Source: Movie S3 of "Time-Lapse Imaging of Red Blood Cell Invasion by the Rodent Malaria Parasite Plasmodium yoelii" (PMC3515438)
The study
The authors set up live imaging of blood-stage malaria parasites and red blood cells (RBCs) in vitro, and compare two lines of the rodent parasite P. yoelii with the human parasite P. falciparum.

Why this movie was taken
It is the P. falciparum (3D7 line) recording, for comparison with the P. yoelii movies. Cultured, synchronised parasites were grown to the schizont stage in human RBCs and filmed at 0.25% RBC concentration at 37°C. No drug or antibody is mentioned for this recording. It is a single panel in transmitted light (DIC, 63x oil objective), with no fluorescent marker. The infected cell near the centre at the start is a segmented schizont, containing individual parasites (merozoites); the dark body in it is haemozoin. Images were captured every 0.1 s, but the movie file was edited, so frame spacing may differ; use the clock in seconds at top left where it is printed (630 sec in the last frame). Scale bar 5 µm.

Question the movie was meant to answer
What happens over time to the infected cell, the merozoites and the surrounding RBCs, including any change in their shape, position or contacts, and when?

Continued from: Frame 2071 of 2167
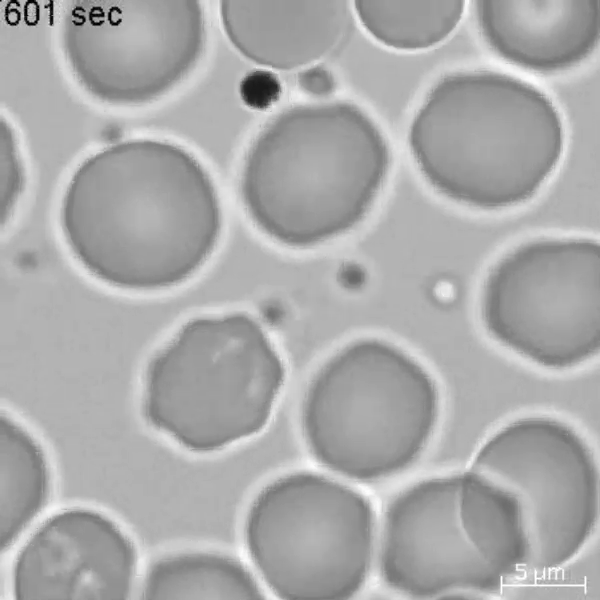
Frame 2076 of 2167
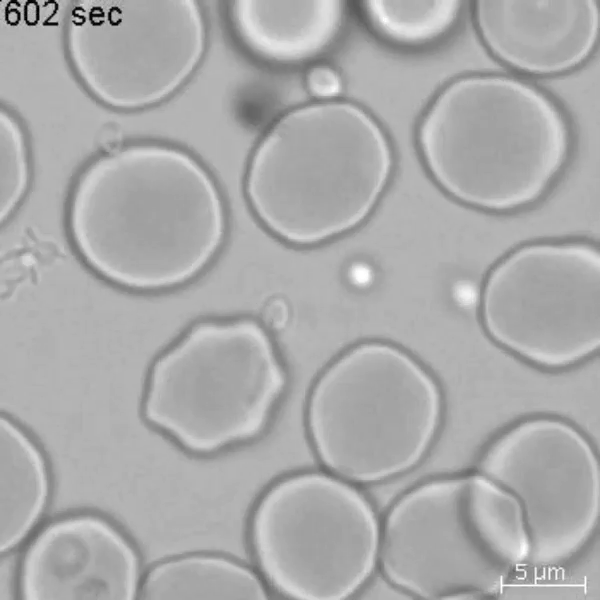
The biology is nearly static over this second. A refocus explains most of the apparent reshaping, but it shows at what height things lie. The body at the echinocyte's shoulder and another beside the upper-left cell resolve as thin, pale ovals in the same plane as branched debris that is probably on the glass. This supports adhesion to the chamber surface; their faint interiors may reflect focus, or spent merozoites or membrane remnants. The haemozoin and two free merozoites go out of focus, so they lie at other heights.

One free merozoite moves roughly 1 µm to the right-hand cell's edge, a step diffusion could produce, and does not dent it. The echinocyte keeps its points, and their sharper look here belongs to the new focus. Its internal streaks are not visible at this depth, which says nothing either way about the parasite.

In the older infected cell, two separate rounded profiles, the upper one ring-like, are clear at this focus, again favouring a double infection.

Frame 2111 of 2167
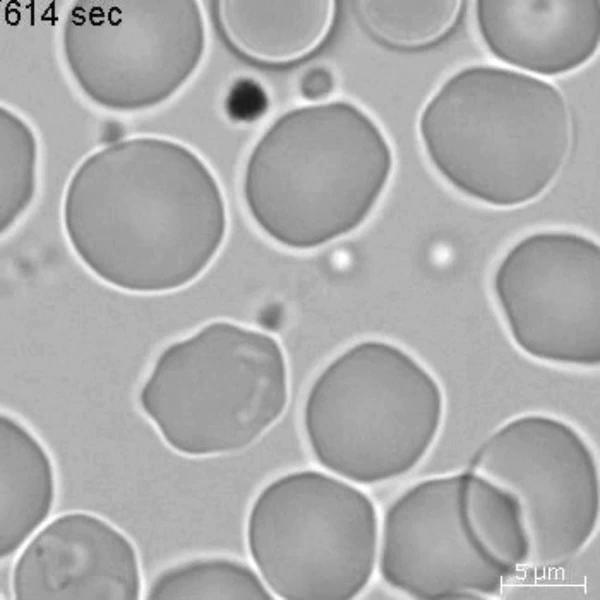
The free merozoites are still making only brief contacts ten minutes after egress, and the red cells they meet stay smooth. The one at the right-hand cell's edge hovers there until about 611 s, then lies some 3 µm away by 614 s, partly because that cell also moves off. The other drifts to the upper central cell's lower edge by 614 s without denting it. Both patterns fit diffusion and weak adhesion. The merozoite between the upper cells holds its place without entering.

The new focus shows the bodies at the echinocyte's shoulder and beside the upper-left cell as compact, darker and about 1 µm across, so they could be intact merozoites stuck to the chamber.

The echinocyte's streaks reappear along its right side and persist through 614 s as two separate bars, so they are real and most likely a spread-out young parasite, though a fold is not excluded. Once focus returns, its points are few and shallow, as they were at 590 s, so partial relaxation has held through the refocus. The older cell's upper parasite again looks irregular and lobed.

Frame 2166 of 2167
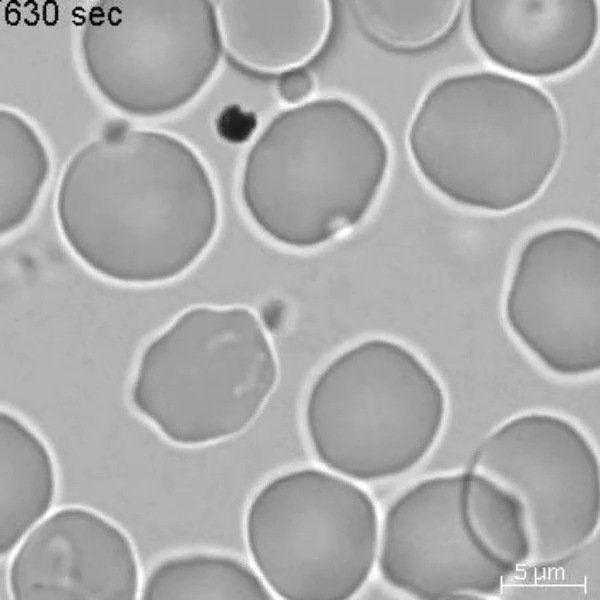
The attacked red cell ends as a partly relaxed echinocyte, and no new invasion is visible. Nearly eight minutes after points formed around 159 s, its outline is shallowly scalloped rather than spiked, filling about 96–98% of its envelope at 616–628 s. In other work the echinocyte stage lasts 5–10 minutes before the cell returns to its earlier shape [PMC4344246], so recovery is under way but incomplete. Its internal streaks keep the same general arrangement from 614 to 630 s, except for partial fading at 628 s. They descend from the rounded body seen earlier, which followed the apparent penetration at 38–75 s, so a young amoeboid parasite is the best explanation; a stable membrane fold is not excluded.

The mobile merozoite reaches the upper central cell's edge at 616 s, overlies its face at 619–622 s and returns to the edge by 625 s without evident deformation, again favouring loose contact or overlap. The other free one mostly fades from focus. The bodies beside the upper-left cell and echinocyte barely move while those cells shift, supporting adhesion to glass. The body between the upper cells is pale-centred and nearly 2 µm wide, so I called it a merozoite too firmly; a membrane vesicle is possible. The haemozoin's notch at 630 s suggests tumbling.

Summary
A mature schizont ruptures to free merozoites that must invade a new red cell within minutes. Here the infected cell drew in and rounded up, then opened abruptly between 0 and 1 s on the clock. By 14 s merozoites lay scattered within a few micrometres of the haemozoin. They then folded the lower-left neighbour repeatedly. From about 38 s one sat cupped in that cell's margin; its exposed part shrank to a small knob that vanished by 75 s, which most likely shows entry. The cell scalloped by 97–100 s and formed spikes by 159–188 s. A rounded internal body, seen from about 244 s and sharp at 284–292 s, grew an arm from about 410 s and became streaks, consistent with a young parasite turning amoeboid. From about 410 s the spikes gave way to progressively shallower scallops, so the cell was partly recovered by 630 s. Three other cells folded and became smooth again, the last at about 176 s. Later contacts were mostly superficial, with only small or brief dents and no visible invasion, probably reflecting waning invasiveness. The haemozoin drifted passively between cells.

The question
The movie answers most of it. It clearly shows the intact schizont (frame 1), then release and short-range dispersal (by frame 231, 14 s). It also shows reversible bending of nearby cells (to frame 506, 100 s, and again before frame 781, 188 s), and spiculation of one cell with partial relaxation (frames 781 to 2166, 188 to 630 s). Invasion is fairly well supported: a merozoite sinks into one cell's margin (about frames 309–425, 38–75 s), that cell spiculates, and a bounded round body later lies inside it. The tight junction and reorientation are not resolved, and the body was not followed continuously after entry, so an abortive attack is not fully excluded.

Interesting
First, early contacts bent cells strongly, strong buckling still occurred at about 176 s, and later contacts left only small or brief dents. Merozoites may lose motor activity or adhesin function within minutes. The pattern is fairly clear, the cause uncertain. Adding fresh red cells at set times after egress, with or without cytochalasin D, would test it.

Second, only one of several strongly folded cells became an echinocyte, and it was the one with the apparent entry. Deformation alone therefore does not cause spiculation; rhoptry discharge or calcium entry may. Confidence is moderate. A calcium indicator with fluorescent merozoites and z-stacks would show the order and follow the internal body from entry to its streak-like form.

Third, the older infected cell often shows two separate profiles at once, each changing between ring-like and lobed forms. Two amoeboid parasites are likely, although the cell is cut by the field edge and tilt contributes. DNA staining with three-dimensional imaging, plus actin inhibition, would settle it.

